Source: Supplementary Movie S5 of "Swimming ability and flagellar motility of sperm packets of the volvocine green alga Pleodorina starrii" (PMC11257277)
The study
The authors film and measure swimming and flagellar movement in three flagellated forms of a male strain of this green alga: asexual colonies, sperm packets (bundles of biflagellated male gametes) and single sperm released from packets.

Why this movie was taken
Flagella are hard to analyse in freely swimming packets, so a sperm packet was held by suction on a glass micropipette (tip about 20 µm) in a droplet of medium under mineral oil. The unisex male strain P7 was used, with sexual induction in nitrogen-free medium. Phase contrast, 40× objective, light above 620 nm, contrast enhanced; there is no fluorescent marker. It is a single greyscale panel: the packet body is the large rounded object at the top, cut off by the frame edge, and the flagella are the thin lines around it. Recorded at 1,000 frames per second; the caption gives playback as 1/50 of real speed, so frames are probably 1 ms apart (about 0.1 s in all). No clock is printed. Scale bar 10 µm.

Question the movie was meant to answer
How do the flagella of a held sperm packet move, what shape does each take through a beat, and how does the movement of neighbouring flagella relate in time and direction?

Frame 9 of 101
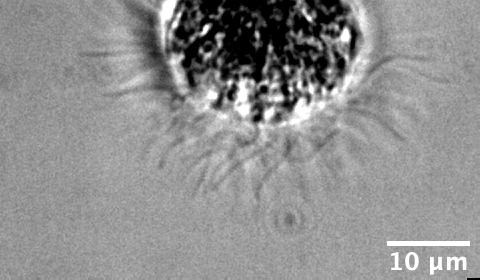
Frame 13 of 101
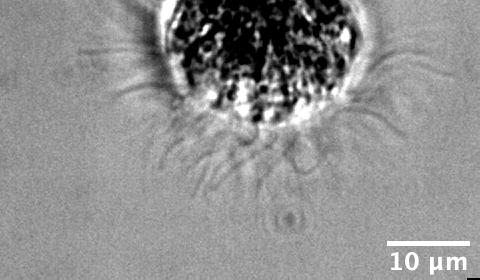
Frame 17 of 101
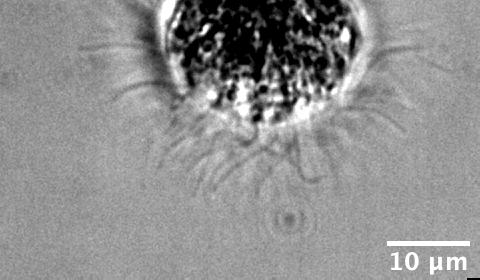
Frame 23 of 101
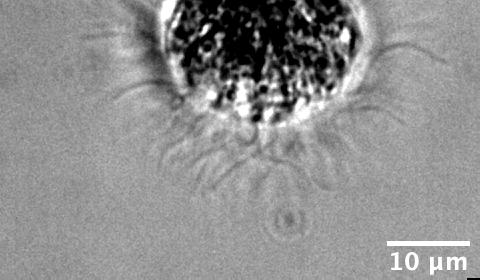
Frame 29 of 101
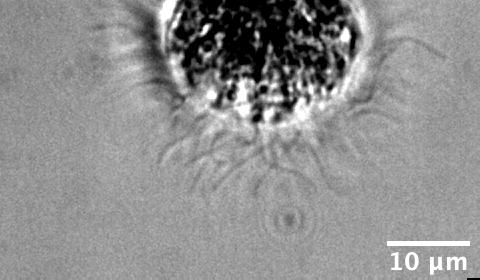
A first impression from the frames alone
A probable beat of about 12 Hz, much slower than the released sperm. Seen: fold, J-shaped unrolling, straight pause, sweep and renewed fold recur after about 80-84 ms. The earlier notes compare this with a released sperm repeating every 21 frames in Movie S4, about 48 Hz if the frame rate was the same. Inference: membership in the packet, crowding, mineral oil, suction or individual condition could slow the beat. If packets slow their flagella and release speeds them up, dissociation would be a motility switch. The movie holds only one cycle of one flagellum, and identity is uncertain during overlaps.

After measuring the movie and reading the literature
Held sperm packet beats slowly; free ones apparently faster
Flagella on a pipette-held bundle of algal sperm beat about once every 70-80 milliseconds, as the authors already report, but waves of beating on two freely swimming bundles in the same paper's first movie recur about every 30-44 milliseconds, so the slow beat may belong to the held preparation and is weak evidence that release speeds the flagella up.

Sperm of the alga Pleodorina starrii travel as packets, bundles of biflagellate males with their flagella at the front. The first reader saw one flagellum on a pipette-held packet beat about every 80 ms, roughly four times slower than a released sperm, and asked whether release is a switch that speeds flagella up.

The decisive test, following the same packet free, held and dissociating, does not exist in these files. What follows is a comparison between different packets under different light.

The slow beat is there. Right of the pole a fold forms at frames 9-10, unrolls, straightens, sweeps, and folds again at 87-91. It is one cycle of one flagellum, read by eye; my automatic matchers failed. The paper supplies the repetition: its ~500 ms kymograph recurs every ~67-75 ms, and its table gives 80.8, 78.3 and 48.3 ms for three packet flagella against 24-42 ms for three single sperm. The finding and the contrast are published.

The reader named a refutation: free packets beating as fast as single sperm. Movie S1 has two measurable free packets. In 2 of 2 the flagellar pattern recurs at 36 ms. Close-ups of packet 0 show three tufts starting at the front and running back along the flank at about 32 ms spacing; packet 1 is less clear, about 36 ms. Peaks at 30-44 ms appear in 8 of 10 sectors, and 9 of 10 after removing the rhythm seen behind the body. Swimming speed fits the paper's, so the clock is sound.

Some results went against this. Band power, which I first counted as support, cannot tell held from free: the held packet looked fast in 4 of 7 sectors. The posterior control ring carries the same rhythm. The colony check was good by pattern but mixed by brightness. Some flanks have later peaks as high as the first, as expected if the true beat were 72 ms. Single flagella cannot be followed through a full beat in S1, so one tuft per beat is inferred.

On balance these two free packets probably (0.65) beat about twice as fast as the held one, which weakens the idea that membership slows flagella and release speeds them. The cause is untested: oil, suction, red light, packet age. A pipette alone need not do it, since pipette-held Volvox cells beat near 33 Hz. The waveform change on release is already discussed by the authors.

If right, the paper's doubled packet period, and its normalized speed of 1.8, may be partly a product of the held preparation. The test is simple: film free packets at 40x in red light, then hold the same ones.

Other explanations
1) Packet membership slows flagella and release speeds them (first reader): supported by the paper's 69 vs 30 ms (n = 3 each); against, 2 of 2 free packets show 30-44 ms waves. About 0.15. 2) Harmonic doubling or alternating groups, so that 36 ms is half of 72 ms: for, some flanks have peaks at 72-92 and 114-126 ms, a few as high as the first (packet 0 left flank 0.29 vs 0.30; packet 1 -120 to -80 degrees, 0.33 at 74 ms), and one packet 1 sector has 44% of power at 8-18 Hz. Against, packet 0 front-right peaks fall 0.41, 0.25, 0.22, 0.15 at 32, 66, 98, 130 ms, and the tufts travel one way with rest between. About 0.2. 3) Variation between packets, age or flagellar length: paper traces span 48-81 ms; not separable from holding. 4) Light: held under >620 nm, free filmed in unfiltered mercury light; not separable, and heating or photoresponse could speed the free ones. 5) Wrong frame interval: unlikely from swimming speed. 6) Identity switch in S5: possible for this cycle; Fig 7B repeats the period.

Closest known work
PMC11257277 (source, opened): same held-packet period and same contrast with single sperm. Left as new: only the free-packet wave interval in its own S1 movie, about half the tabulated packet period. PMC4528573 (opened in passages): Volvox carteri colonies beat at 32.3 +/- 3.1 Hz with symplectic waves; PMC5070036 (abstract) describes such colonies as pipette-held. PMC4113993 (opened in passages): pipette-held isolated Volvox cells, mean 33.0 Hz; so a pipette alone need not slow a volvocine cell to 12 Hz, but these are not sperm. PMC4361863 and PMC13031697: abstracts only, on fluid effects on Chlamydomonas beating and on sperm bundles.

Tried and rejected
Band power as a slow/fast test: rejected, the held packet looks like the free ones. Decorrelation time: also no use, held 7-15 ms, free 10-18 ms. J template matching and S5 self-similarity: failed; no positive case at 70-80 ms from 101 frames. Colony check: pattern similarity gave 25-32 frames in 6 of 7 sectors with a peak, one at 43, but ring brightness was mixed (first peaks 32, 18, 45, 36 frames). Posterior control ring also shows 32-34 ms; regressing it out left the peak in 9 of 10 sectors. Without regression, two packet 1 sectors near the front show no 30-44 ms peak, and after it the one straight ahead still shows none. Posterior-edge velocity: packet 0 gave NaN, packet 1 noisy with peaks at 20-35 Hz. A check returned nothing and was rerun.

